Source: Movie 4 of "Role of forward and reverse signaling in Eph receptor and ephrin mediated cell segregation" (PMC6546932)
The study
The authors mix human HEK293 cell lines that stably overexpress the receptor EphB2 or its ligand ephrinB1, and ask how signaling into the EphB2 cells (forward) and into the ephrinB1 cells (reverse) affects the sorting of the two populations.

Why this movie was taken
To follow individual cells late in a segregation assay, at high density. Green: EphB2 cells. Red: cells expressing ephrinB1-6F, in which all cytoplasmic tyrosines are mutated, designed to disrupt reverse signaling. The colours are whole-cell labels (cell tracker dyes) that mark cell identity, not signaling activity. Single panel, fluorescence time lapse on fibronectin-coated glass. Images are stated to be taken every 3 min; the related figure covers about 300 min. Many file frames are repeats. No clock or scale bar is visible.

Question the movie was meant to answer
How do green and red cells behave when they meet, and how does the arrangement of the two populations change, if at all, over time?

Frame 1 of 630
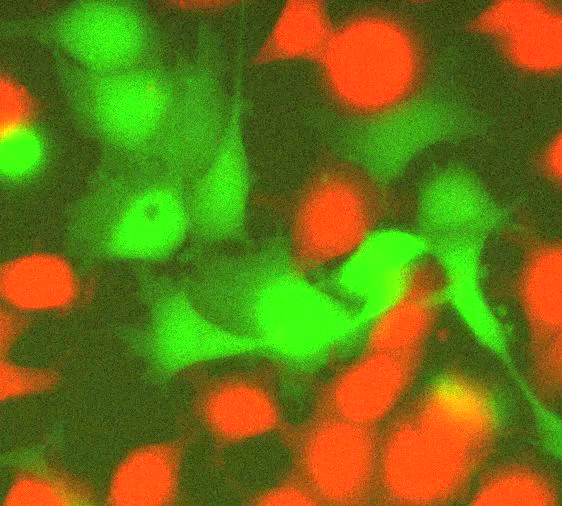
Two HEK293 populations share a fibronectin surface and can read each other only by touch. EphB2 is a receptor tyrosine kinase, and its ligand ephrinB1 is itself membrane-anchored, so binding at a contact can signal both ways. In other work, forward signaling remodels actin through Rho-family GTPases, making EphB2 cells retract and move away, while reverse signaling runs partly through phosphorylated tyrosines in the ephrinB1 tail. The 6F mutant should still present ligand but lack that tyrosine-dependent route, so the movie asks whether forward signaling is enough to drive repulsion and keep the populations apart.

Sorting already looks partial. Most EphB2 cells form a loosely connected group, spread with thin lamellae and long processes, while several ephrinB1-6F cells line up beside one another below it. The border is not clean: one ephrinB1-6F cell sits among EphB2 cells, and a curved, intensely labelled EphB2 cell presses against the end of the ephrinB1-6F row. Mixed signal at a few contacts probably means overlapping cells. The ephrinB1-6F cells look rounder, though their bright cell bodies may hide thin edges. Cell-free gaps leave room to move. A single frame cannot show which contacts are repulsive; the tracer dyes report identity, not signaling.

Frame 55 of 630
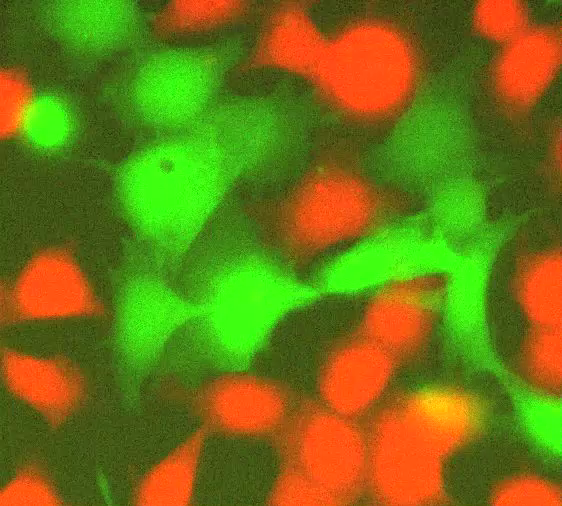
EphB2 cells are withdrawing from the ephrinB1-6F row while holding on to each other, so the border sharpens mainly through movement on the receptor side. The central EphB2 cell first loses its broad edge beside the row, then shifts away, leaving a concave margin and a cell-free gap. The row itself stays joined and moves little. This is what forward signaling would produce, probably by raising actomyosin contractility and loosening adhesion at the contact, though ordinary migration or a pull from neighbours could also contribute.

The curved EphB2 cell straightens and lifts partly off the end of the row, stretched between EphB2 neighbours and tied to the central cell by a thin bridge. Elsewhere, a spindle-shaped EphB2 cell loses its long process and packs against the vacuolated cell until their outlines merge, which suggests close apposition or overlap rather than proven fusion.

Separation is not universal: the enclosed ephrinB1-6F cell stays put, and a rounded EphB2 cell still touches its ephrinB1-6F neighbour.

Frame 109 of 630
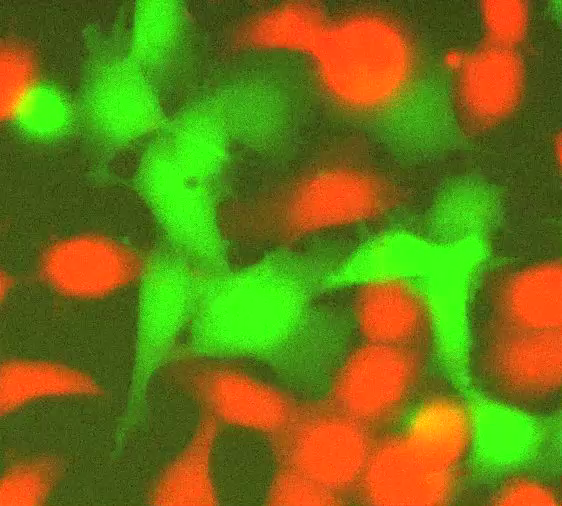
Contact now seems to make EphB2 cells pull in locally, while ephrinB1-6F cells show no matching recoil. A lone ephrinB1-6F cell migrates up to the EphB2 group and extends a thin process. As it nears, the vacuolated EphB2 cell loses its lamella on that side, leaving a short-lived strand, and narrows from broad to tapered. The enclosed ephrinB1-6F cell stays put but spreads a faint lamella into space that EphB2 cells have vacated. This fits one-sided, forward-driven contraction, although the vacuolated cell could also be changing shape as it migrates.

Retraction is not lasting. The gap beside the ephrinB1-6F row, which I took as a sharpening border, is refilled by a dim EphB2 sheet, either a lamella or an underlying cell. Another EphB2 cell moves in beside the row's far end. The central cell's thin bridge to the curved cell breaks; the curved cell shortens and thickens but still cups the row. EphB2 cells thus retract and re-explore, so the populations remain interleaved.

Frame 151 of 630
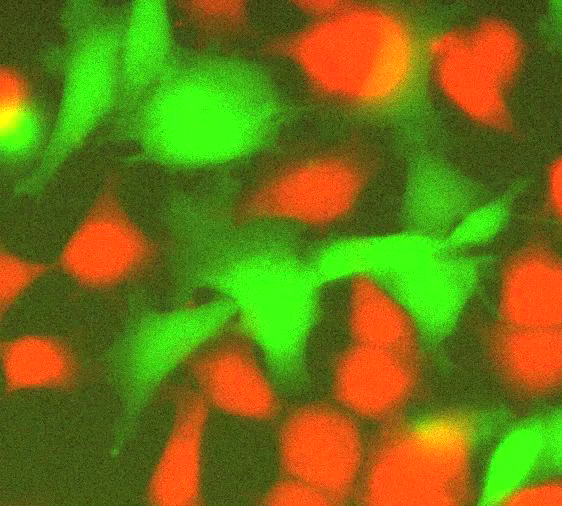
The EphB2 group is breaking apart where the vacuolated cell is wedged between the lone ephrinB1-6F cell and the enclosed one. The vacuolated cell first shortens its lower tail, then snaps free, rounds up and quickly respreads against the upper EphB2 cells. That sequence looks like contraction followed by elastic recoil; no daughter cells appear, which argues against division. Soon afterward the elongated EphB2 cell pulls its upper end away from the lone ephrinB1-6F cell. Forward signaling at these contacts could drive both, though release of tension between EphB2 neighbours may explain much of the speed.

The lone ephrinB1-6F cell does not flee: it turns and protrudes into the vacated space, which the central EphB2 cell also re-explores with a faint lamella. Beside the row, the dim EphB2 sheet withdraws again as the central cell narrows, reopening the gap. The curved cell loses its lower tether but has rejoined the central cell. EphB2 cohesion is thus less stable than I first suggested, and the rounded EphB2 cell still stays with its ephrinB1-6F neighbour.

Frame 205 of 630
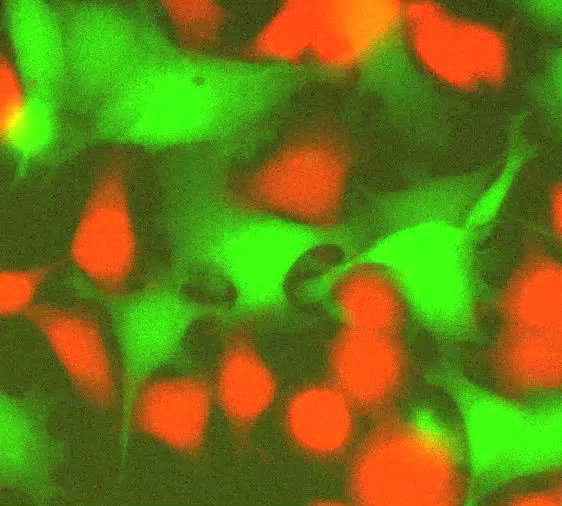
The central EphB2 cell goes through another withdraw-and-re-explore cycle. It pulls its tail out from between two ephrinB1-6F neighbours and briefly leaves a small remnant behind, then widens sideways along its EphB2 neighbours. The ephrinB1-6F cell below stays close to its old position, so the EphB2 cell opens this gap. This fits forward-driven contraction and de-adhesion, though ordinary tail retraction could look similar. Ruffles soon return, and the cell sends a new protrusion toward the same neighbour, which is itself tapering upward.

EphB2 contacts are also reshaped: rounded cell-free openings split the central cell from the elongated cell and then from the curved cell, leaving narrow bridges. Local contraction or tension may thin these contacts.

An ephrinB1-6F cell migrates up beside the elongated EphB2 cell and stretches along it as that cell's lower half narrows to a tail. The vacuolated cell spreads broadly again, so its rounding was reversible. The populations remain interleaved; repulsion seems to be local and transient.

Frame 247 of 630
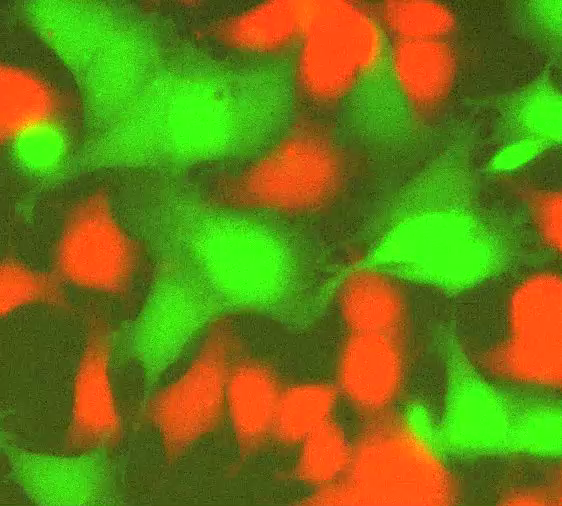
The EphB2 cells reconnect with one another while clearing ephrinB1-6F contacts, so the local border sharpens. The central and elongated cells close the opening between them and form a shared, arched margin facing the ephrinB1-6F cells. The elongated cell shortens its tail, and a gap appears where an ephrinB1-6F cell had pressed along its flank. The curved cell abruptly withdraws the lobe beside the row, keeping only a narrow process across its end; it also loses the spindle-shaped EphB2 cell. Forward-driven contraction plausibly explains these retractions, although tension release may contribute.

The ephrinB1-6F side is not passive: the cell left of the elongated cell shortens, shifts away and tapers again. This weakens my claim of one-sided recoil, though ordinary migration could explain it. Below the arch, a round ephrinB1-6F cell elongates and pinches into two smaller bodies, probably dividing, and these join the neighbouring chain, so proliferation as well as movement may enlarge clusters. The enclosed ephrinB1-6F cell still prevents clean separation.

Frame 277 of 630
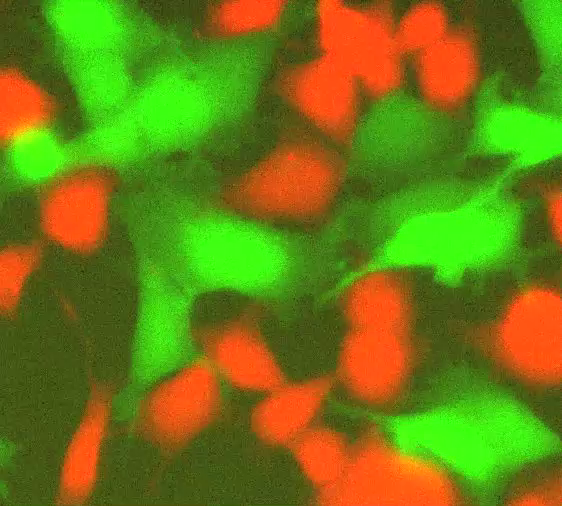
EphB2 and ephrinB1-6F cells re-engage at the border that had just cleared, while like cells lose contacts too. Two ephrinB1-6F cells below the arch move up and meet the lower end of the elongated EphB2 cell, which holds its place and even keeps a small foot beside them. Contact therefore does not reliably trigger retraction, so the sharpened border was temporary.

On that cell's other flank, two ephrinB1-6F cells briefly join by a thin process, which then breaks and leaves a fragment. The upper partner stretches a tail along the EphB2 flank, withdraws it and moves up against the rounded EphB2 cell; the lower one shifts away. Tension and tail release could explain this, but it again counts against recoil being exclusive to EphB2 cells.

Clearer EphB2 retractions occur elsewhere: the dim EphB2 cell pulls its wedge out from between ephrinB1-6F cells, and one near the large ephrinB1-6F mass withdraws its upright process, then respreads. Forward signaling may contribute to both.

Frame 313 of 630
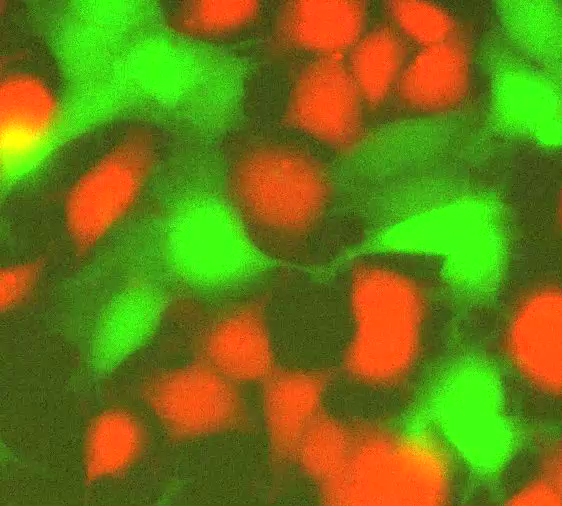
EphB2 cells now withdraw from several ephrinB1-6F contacts while spreading into free space, so clear margins open even as the populations stay interleaved. The elongated cell, which had held its foot against two ephrinB1-6F cells, pulls it in and shifts aside. My earlier example of tolerated contact may therefore have been delayed retraction. Meanwhile the central-elongated pair rapidly spreads a broad, thin lamella to its free side, passing beneath or beside another ephrinB1-6F cell, so protrusion and retraction run together.

Around the enclosed ephrinB1-6F cell, gaps widen as the upper EphB2 cells draw back and the central-curved contact thins to a taut strand. The EphB2 cell by the large ephrinB1-6F mass loses its long process and becomes compact, though it still overlaps the mass. Forward-driven contractility could explain these withdrawals, with tension thinning the strand.

The ephrinB1-6F cell near the rounded EphB2 cell also elongates as they separate, and the upper ephrinB1-6F cluster loosens, so like-cell cohesion is not fixed either.

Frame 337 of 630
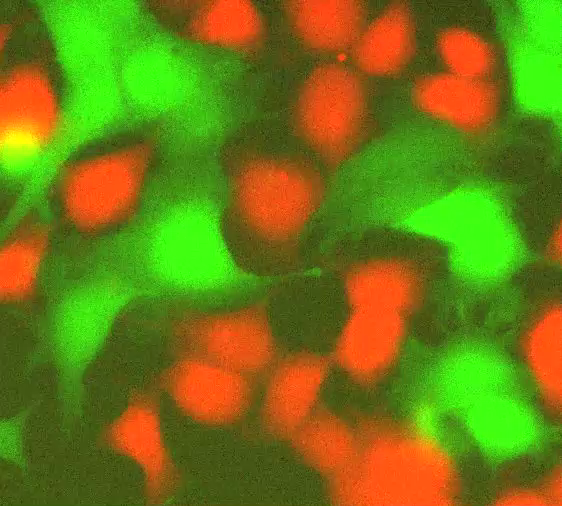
The last EphB2 tether below the enclosed ephrinB1-6F cell gives way, opening the ring around that cell. The taut strand thins and parts. The curved cell quickly draws in its side, leaving a wider gap above the row, while the central cell keeps a knobbed stub. Tension between EphB2 neighbours probably broke this contact, with contraction triggered by ephrinB1-6F contact possibly adding pull. The dim EphB2 lamella beside the curved cell then advances toward the enclosed cell, so the opening does not end exploration.

The elongated EphB2 cell pushes a long process into free space and, with the central cell, restores a smooth arched border facing the ephrinB1-6F cells, which suggests retraction at contacts combined with spreading elsewhere.

The ephrinB1-6F cells also rearrange: the upper cluster splits, its right-hand pair moving off together. At the end of the row, two ephrinB1-6F cells that had been distinct neighbours since early in the movie, and whose outlines had just merged, show the cleft between them again; they were overlapping, not dividing. Mixed signal persists at the rounded EphB2 cell and the large mass, so separation remains incomplete.

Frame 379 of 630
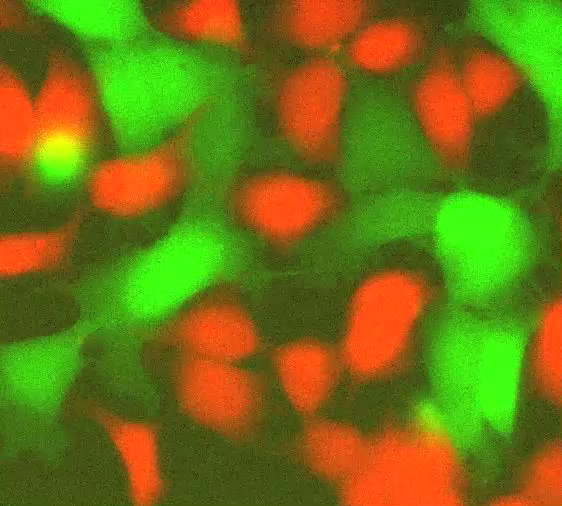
The EphB2 cells dismantle one border and rebuild another. Within roughly 10 min the central cell withdraws its sheet from beneath and between two ephrinB1-6F cells, opening a gap, and draws out into a slanted spindle. The elongated cell loses its long process and shifts away, so their arch narrows to a thin junction while a faint EphB2 lamella fills the space below it. Forward-driven contraction plausibly clears the sheet, with tension between EphB2 neighbours shaping the junction.

Exploration continues: the curved cell rounds up, while dim EphB2 lamellae spread beneath the enclosed ephrinB1-6F cell and meet the central cell's thin strand, nearly closing the ring again. An upper EphB2 cell, which had stretched a sheet and a long tail past the rounded EphB2 cell, thins and then pulls both back. The rounded cell is left exposed but stays against its ephrinB1-6F partners, so it does not follow its EphB2 neighbour.

The two ephrinB1-6F cells at the row's end overlap into one smooth outline, so like cells can press together tightly enough to hide their border. The populations remain interleaved.

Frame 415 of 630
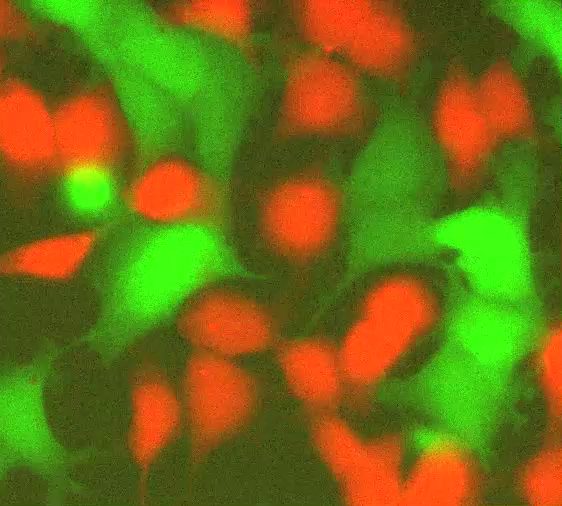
EphB2 cells pull back around the enclosed ephrinB1-6F cell, reversing the near-closure of its ring. The dim EphB2 lamella beneath it thins, then draws back toward the curved cell, leaving fine strands like retraction fibres; the EphB2 cells on the opposite side also narrow away. Two-sided withdrawal around a cell that barely moves fits forward-driven contraction, but the enclosed cell rounds up too, perhaps because it has lost neighbours or is preparing to divide.

Below the central cell, the EphB2 lamella retracts first, then an ephrinB1-6F cell moves up into the cleared space, trailing a thin tail. The rounded EphB2 cell slides out of its overlap yet keeps touching its partner. The lone ephrinB1-6F cell beside it loses its process and becomes compact.

EphB2 exploration persists near the large mass, where a lamella spreads between ephrinB1-6F cells. The two ephrinB1-6F cells at the row's end slide partly apart, so the cleft between them shows again while they stay in contact.

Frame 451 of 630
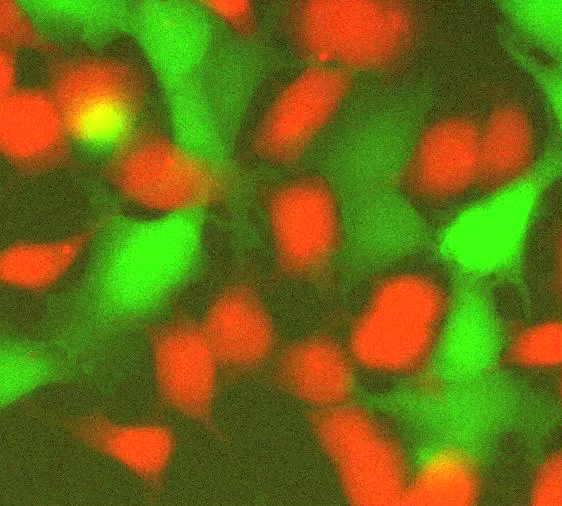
The EphB2 cells alternate between pulling back and re-exploring, and cohesion among them yields as readily as contact with ephrinB1-6F cells. A cleft opens between the curved EphB2 cell and its lower neighbour; both then narrow, leaving fine strands, while the curved cell draws into a triangle with a process toward EphB2 cells beyond. Tension between these cells may explain this, and so may repulsion between like cells: in a related HEK293 assay, EphB2 cells also recoiled after 47% of contacts with each other, against 84% with unmutated ephrinB1 cells (PMC5550979). The central cell loses its side process, then withdraws from the ephrinB1-6F cell above, opening a crescent gap, as its opposite end joins an EphB2 neighbour in a continuous sheet.

EphB2 lamellae again close in on the enclosed ephrinB1-6F cell, which elongates without dividing, weakening my pre-division suggestion. The rounded EphB2 cell slides over its partner, around its edge and back into overlap, so it is probably loosely attached on top rather than resisting repulsion. Away from EphB2 cells, an ephrinB1-6F cell retracts its tail and protrudes in a new direction, so such turning needs no EphB2 contact. The row-end pair of ephrinB1-6F cells compacts and stays together.

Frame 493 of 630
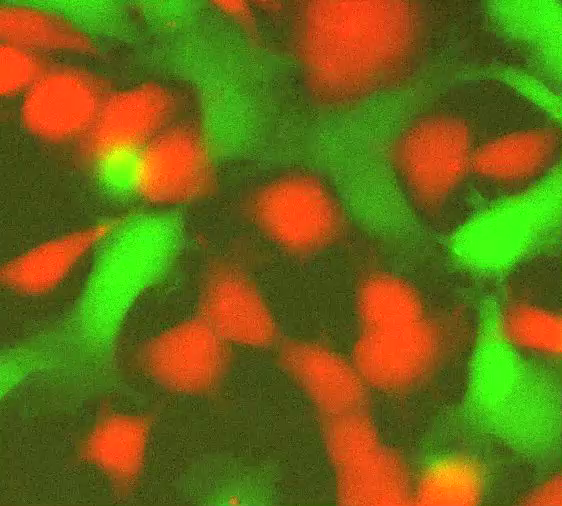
Like cells now join on both sides, so this is the clearest local sorting so far. The ephrinB1-6F cell separating two EphB2 sheets moves up into the large upper ephrinB1-6F body, a different one from the mass near the row, until their outlines merge. The EphB2 cells spread into the vacated space and meet in a continuous band. An EphB2 arm also crosses over the neighbouring ephrinB1-6F pair to EphB2 cells beyond. Displacement therefore comes from the ephrinB1-6F cell leaving as well as EphB2 protrusion.

EphB2 cells retract elsewhere: the central cell narrows, leaving a concave margin and a gap beside two ephrinB1-6F cells, and the curved cell's lower neighbour tapers away from the row-end pair, keeping a thin neck. Forward-driven contraction fits both. Lamellae beneath the enclosed ephrinB1-6F cell clear again, and it rounds.

Meanwhile ephrinB1-6F cells link into a chain, and others gather around the rounded EphB2 cell, which stays attached. The pair beneath the EphB2 arm draws apart to a narrow junction, however, so cohesion remains variable.

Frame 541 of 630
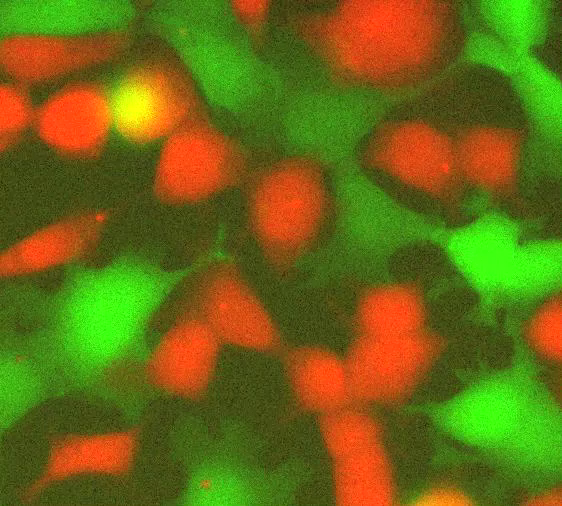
The central EphB2 cell now gives the clearest one-sided withdrawal from a single neighbour so far. It first stays against the lone ephrinB1-6F cell's tip and the cluster holding the rounded EphB2 cell. Then its upper edge turns concave and pulls back by about half a cell diameter in 15 min, while the ephrinB1-6F tip stays extended and even advances. This is what forward-driven contraction predicts without a matching tyrosine-dependent reverse response; in a related assay, unmutated ephrinB1 cells recoiled after 92% of contacts with EphB2 cells (PMC5550979). The gap on the cluster side has two causes, because the rounded EphB2 cell and its ephrinB1-6F partners move away as well. The central cell also broadens and extends back toward two other ephrinB1-6F cells, so it is redirecting its spreading rather than fleeing.

The curved cell and its lower neighbour lose their thin neck, and the neighbour first compacts, then probes toward the ephrinB1-6F chain; tension probably helped break this link. The chain gains the row-end pair, still visibly two cells, as close neighbours. The EphB2 arm over the other ephrinB1-6F pair loses its far connection, then rejoins EphB2 cells, so sorted contacts remain provisional. The rounded EphB2 cell slides fully over an ephrinB1-6F cell, supporting loose attachment on top.

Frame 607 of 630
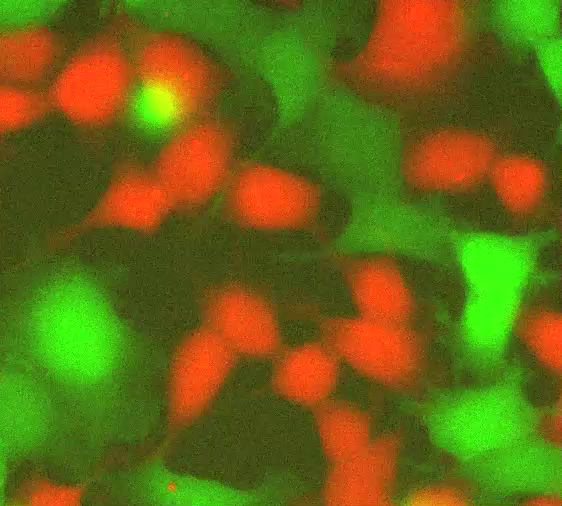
The EphB2 cells clear space around the ephrinB1-6F cells, which gather into it, so sorting again depends on movement by both populations. The central EphB2 cell first advances a thin lamella between the lone ephrinB1-6F cell and the chain, then withdraws it, rounds up and spreads a faint sheet on its other side. The lone cell migrates past, trailing a tail, and joins the cells around the rounded EphB2 cell. The enclosed cell shifts the same way, though a faint EphB2 strand remains between it and this cluster.

An upper EphB2 cell curves away from the cluster, and one below the chain flattens and recedes; forward-driven contraction could explain both. The ephrinB1-6F cells' approach suggests they can move and associate without tyrosine-dependent reverse signaling, but not that they attract each other.

The EphB2 arm over the pair thins and disappears, while strands renew the link between the curved cell and its lower neighbour before that contact narrows. The rounded EphB2 cell slides partly out of overlap yet stays attached, so separation remains incomplete.

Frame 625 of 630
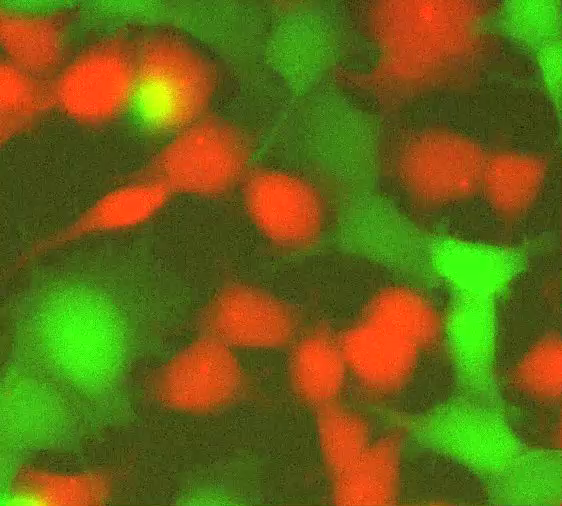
One group of EphB2 cells ends the movie linked into a near-continuous cord with ephrinB1-6F clusters on both sides. The central EphB2 cell and its neighbour stay apart from this cord, across the ephrinB1-6F cells, and spread a faint sheet into the space between. In the cord, the curved cell thins along its flanks while its foot reaches the lower neighbour, re-forming that contact, so the cells narrow beside ephrinB1-6F cells but hold on to each other. Forward-driven contraction fits, though tension along the cord could also thin it. The arched sheet clears the top of the row-end ephrinB1-6F pair, which compacts until its outlines merge, but one of these cells then leans back toward the curved cell, and a new EphB2 process probes below.

Below the chain, the EphB2 cell recedes as its ephrinB1-6F neighbour loses its tail and rounds up, so withdrawal is again two-sided. The rounded EphB2 cell slides over its partner and partly back.

Overall, like cells gather through repeated retraction, re-exploration and migration, and direct contact between the two populations is now much rarer than in the first half of the movie. If these are 6F cells, tyrosine-dependent reverse signaling is not essential for this partial sorting, but one field cannot exclude a quantitative contribution.

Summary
EphB2 and membrane-bound ephrinB1 meet only at cell contacts. Forward signaling there is known from other work to make EphB2 cells contract and detach, but the tracer dyes do not show signaling. The 630 frames hold 105 evenly spaced images; at the stated 3 min per image they span about 312 min.

At the start, partly grouped EphB2 cells press against an ephrinB1-6F row and surround another ephrinB1-6F cell. By about 100 min (frame 205), EphB2 cells have repeatedly withdrawn from and re-explored these contacts, while openings split some EphB2 neighbours. By about 165 min (frame 337), a taut EphB2 tether has broken, leaving a gap around the enclosed cell. By 225 min (frame 451), EphB2 lamellae have closed in again. From about 245 min (frame 493), like cells join more often: EphB2 sheets meet and ephrinB1-6F cells link into a chain. At the end, some EphB2 cells form a narrow cord between ephrinB1-6F clusters, while others remain a separate group. Sorting thus emerges from retraction, renewed exploration and migration by both populations, and stays incomplete.

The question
The movie answers this partly. After meeting ephrinB1-6F cells, EphB2 cells often lose lamellae, turn concave or pull away, most clearly at frames 313 and 541. The response is variable: some contacts persist, and EphB2 cells often return. EphrinB1-6F cells more often hold position or enter cleared space, but some also shorten or leave (247, 277, 625). Unmutated ephrinB1 cells recoiled after 92% of contacts with EphB2 cells in a related low-density assay (PMC5550979), so weaker recoil here would fit lost reverse signaling, but it was not counted.

Direct contact falls late. About 12–15% of cell edge touches the other population through the first three quarters of the movie, and about 5% in the last 45 min. Local grouping on the scale of one cell changes little, and fading dye and a smaller EphB2 area may add to the fall, so this is gap opening more than large-scale sorting. The companion movie, probably with unmutated ephrinB1, shows a compact EphB2 island with few mixed contacts from its first frame. The two fields differ at the start, so this is not a fair test of the mutation. If these are 6F cells, partial sorting does not require tyrosine-dependent reverse signaling. One field without a signaling readout cannot show whether that signaling contributes or prove that forward signaling causes each retraction.

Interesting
A rounded EphB2 cell stays with ephrinB1-6F cells throughout, sliding over them (frames 1, 337, 451, 625), even when an EphB2 neighbour's sheet and tail reach past it and withdraw (337–379). The association is clear; its cause is not. The cell may be loosely attached on top, dying, or partly engulfed. Confocal stacks, a viability dye and phospho-EphB2 staining would help distinguish these.

EphB2 margins often curve around ephrinB1-6F cells across an apparent gap (337, 625). The gap could be space cleared by retraction, or hold thin ephrinB1-6F lamellae too dim to see. In the related assay, actin-rich retraction fibres crossed such gaps and were read as one phase of a cycle of adhesion and repulsion (PMC5550979); the fine EphB2 strands at frame 415 resemble them. I am moderately sure of the pattern and unsure of its cause. Membrane labels with TIRF imaging would test this.

EphB2 cells also break from each other, and one snaps free and rounds up within about 10 min (109–151). Tension through the EphB2 group may reshape borders independently of local ephrin contact, but like-cell repulsion is another explanation: EphB2 cells recoiled after 47% of contacts with each other in the related assay (PMC5550979). Laser-cutting tethers and inhibiting ROCK, in mixed and EphB2-only cultures, would help separate these effects.

